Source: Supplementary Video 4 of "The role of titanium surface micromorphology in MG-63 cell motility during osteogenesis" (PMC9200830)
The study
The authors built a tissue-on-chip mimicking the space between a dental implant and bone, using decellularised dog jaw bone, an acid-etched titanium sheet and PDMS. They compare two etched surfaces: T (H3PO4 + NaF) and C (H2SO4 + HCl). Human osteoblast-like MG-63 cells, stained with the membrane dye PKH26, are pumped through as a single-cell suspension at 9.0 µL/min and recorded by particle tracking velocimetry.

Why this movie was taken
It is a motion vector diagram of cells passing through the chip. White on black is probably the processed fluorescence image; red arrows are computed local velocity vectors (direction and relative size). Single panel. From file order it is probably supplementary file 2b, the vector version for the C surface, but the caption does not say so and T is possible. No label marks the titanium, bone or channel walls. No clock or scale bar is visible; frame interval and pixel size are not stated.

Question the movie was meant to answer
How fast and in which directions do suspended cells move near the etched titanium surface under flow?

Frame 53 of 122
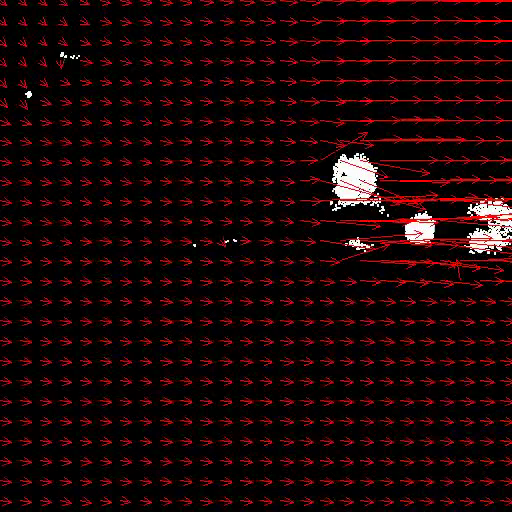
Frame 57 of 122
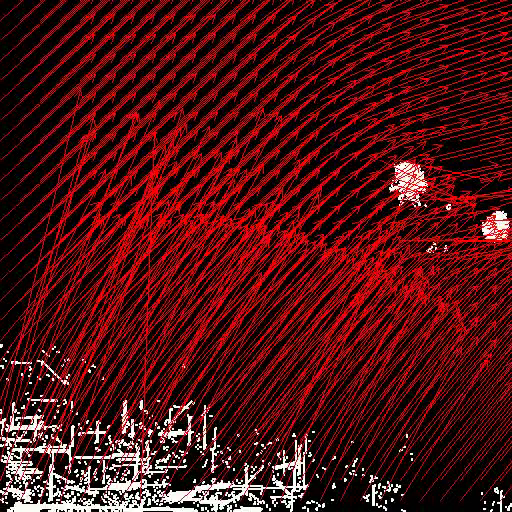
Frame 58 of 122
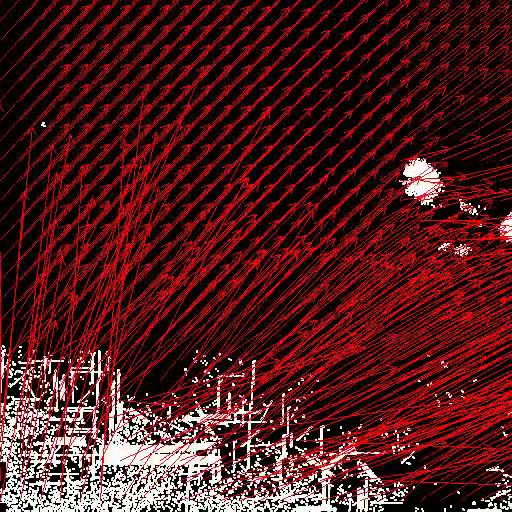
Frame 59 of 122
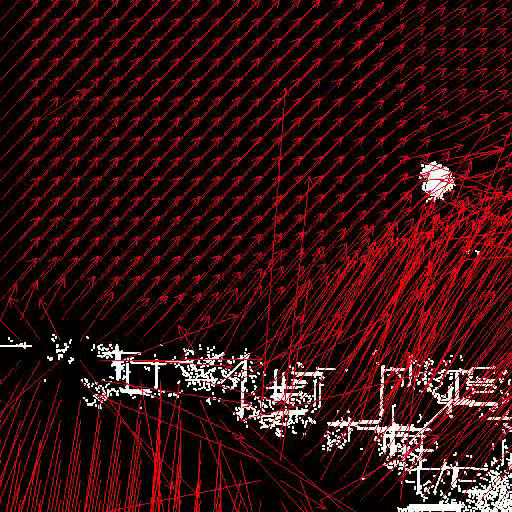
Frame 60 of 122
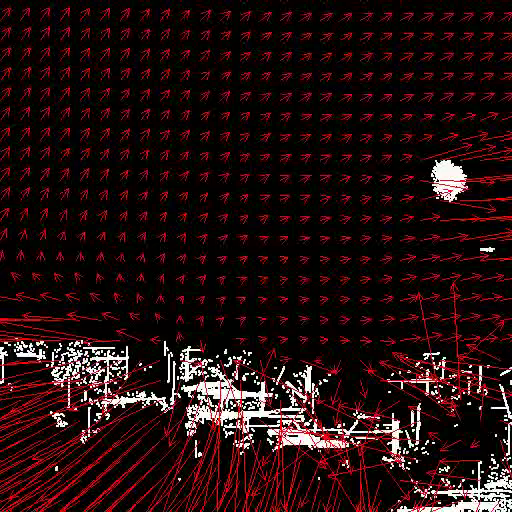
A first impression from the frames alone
The vector field depends on the brightness and number of cells, which could bias a comparison of etched surfaces. Individual arrow artefacts are in the notes, but their pattern has a consequence. One cell can populate nearly the entire field with arrows; their length jumps between frames 87 and 90 while that cell's speed is steady. When no bright cell is present the solid generates surges and reversals. Field-averaged speed or direction would therefore change with staining, focus and cell count, without any change in motility or flow. A surface with fewer passing bright cells could appear more turbulent.

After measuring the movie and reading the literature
Automatic image brightening creates false motion arrows
When a bright cell leaves the view the video's contrast is automatically raised, flickering specks on the motionless titanium are then read as motion, and the arrows scatter although the real cells keep drifting to the right.

First, what is missing: the decisive test of bias, recalculating the published speeds with the solid masked and gain fixed, cannot be run because only one movie per surface and no software settings are available. The observation holds; its wider consequence is only partly supported.

The movie shows how suspended bone-like cells drift past etched titanium. In frames 66-95 one cell crosses alone, yet arrows fill nearly the whole field. They follow the cell loosely as it accelerates (rho 0.61, 30 frames), but during 13 frames of steady motion their length ranges from 8 to 22 pixels without relation to speed. Spreading of a few vectors into empty fluid is the likely reason, inferred.

The surges and reversals have another cause. Video 3 is the raw recording. In C, 6 of 6 brightness-step events fit a bright cell entering or leaving; in T only 1 of 3 smaller ones does. At raw frame 99, as a cell exits, fluid brightness goes from 43 to 130 and noise grows in proportion. White specks then appear on the solid in 24 of 30 bright frames and 2 of 92 others. The solid itself does not move in 24 of 24 raw frame pairs, yet matching the authors' white specks between frames gives displacements in 498 of 641 windows with no common direction (resultant 0.04). The same code gives rightward motion in 29 of 29 single-cell pairs. Real objects keep moving right.

Two results went against a simple story. My own rethresholding of the raw frames did not give scattered directions, only a tenfold loss of mean speed, and masking the solid barely restored it. Normalising gain removed the false solid but left no vectors in 25 of 25 frames. Fixing the scale would therefore not by itself rescue the field.

Does it bias the comparison? The artefact is unequal in this pair: 26 of 122 C frames, 2 of 198 T frames. The paper's qualitative statement that directions are balanced on T but not on C rests on these arrow movies and is exposed. The speed difference is less so: individual cell tracks still give faster cells on C, though near the surface that is one cell each. Methods do not say whether exported speeds were tracks or field averages.

The paper does not mention the problem. Its components, stationary background, low seeding, contrast variation and spurious vectors, are reviewed by the software supplier's authors. This is an explained artefact of a known family, useful to anyone reusing the movies, with no new biology.

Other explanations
Real flow reversal (0.02): against, a speck and defocused cells move right in the same frames.
Titanium vibration (0.01): against, shift (0,0) in 24 of 24 raw pairs; an early edge drift of ~12 px precedes these frames.
Lamp or exposure change (0.06): against, 6 of 6 C steps fit bright-cell entry or exit and noise exponent is 0.98; camera auto-gain is not separable and has the same consequence.
Published T-C speed difference wholly made by this artefact (0.08): against, single-cell tracks still give C faster and tables list n=25 and n=15. Not excluded: source of exported speeds is not stated.
Compression (0.02): cannot make a uniform three-fold step.

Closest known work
PMC6165422 (opened in passages), nearest: micro-PIV review by Dantec authors, the supplier of the software. Same: low seeding, stationary background features, contrast variation, spurious vectors in unseeded phases; remedies are background subtraction, normalisation and masks. Left as new: only this instance, where gain is tied to a bright cell entering or leaving. No new biology.
PMC12567961 (abstract only): overexposure and reflections reduce PIV accuracy; opposite intensity problem.
PMC6632044 (abstract only): interpolation to repair PIV vectors.
PMC5472168, BaSiC (abstract only): temporal background variation biases quantification.
PMC9200830: source, opened.

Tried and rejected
Rerun of vectors from raw frames: failed to give scattered directions. Rerun on the authors' white pixels: gave them, with a passing control. Arrows as pure noise: rejected, they follow acceleration over frames 66-95. Flow reversal and solid motion: not found. Do tracks erase the T-C difference? No: near the surface 55 um/s (T, one cell, ~50 um up) against 292 um/s (C, one cell, ~37 um up); at 120-170 um, 156-423 for T (n=2) and 397-778 for C (n=3) (1152 um field from Fig 3d, about 0.055 s per frame inferred). One movie per group, depth unknown, defocused cells included. Cannot be run: recalculation of published T and C values, as the full recordings and settings are absent. First arrow-fit script failed and was rewritten.

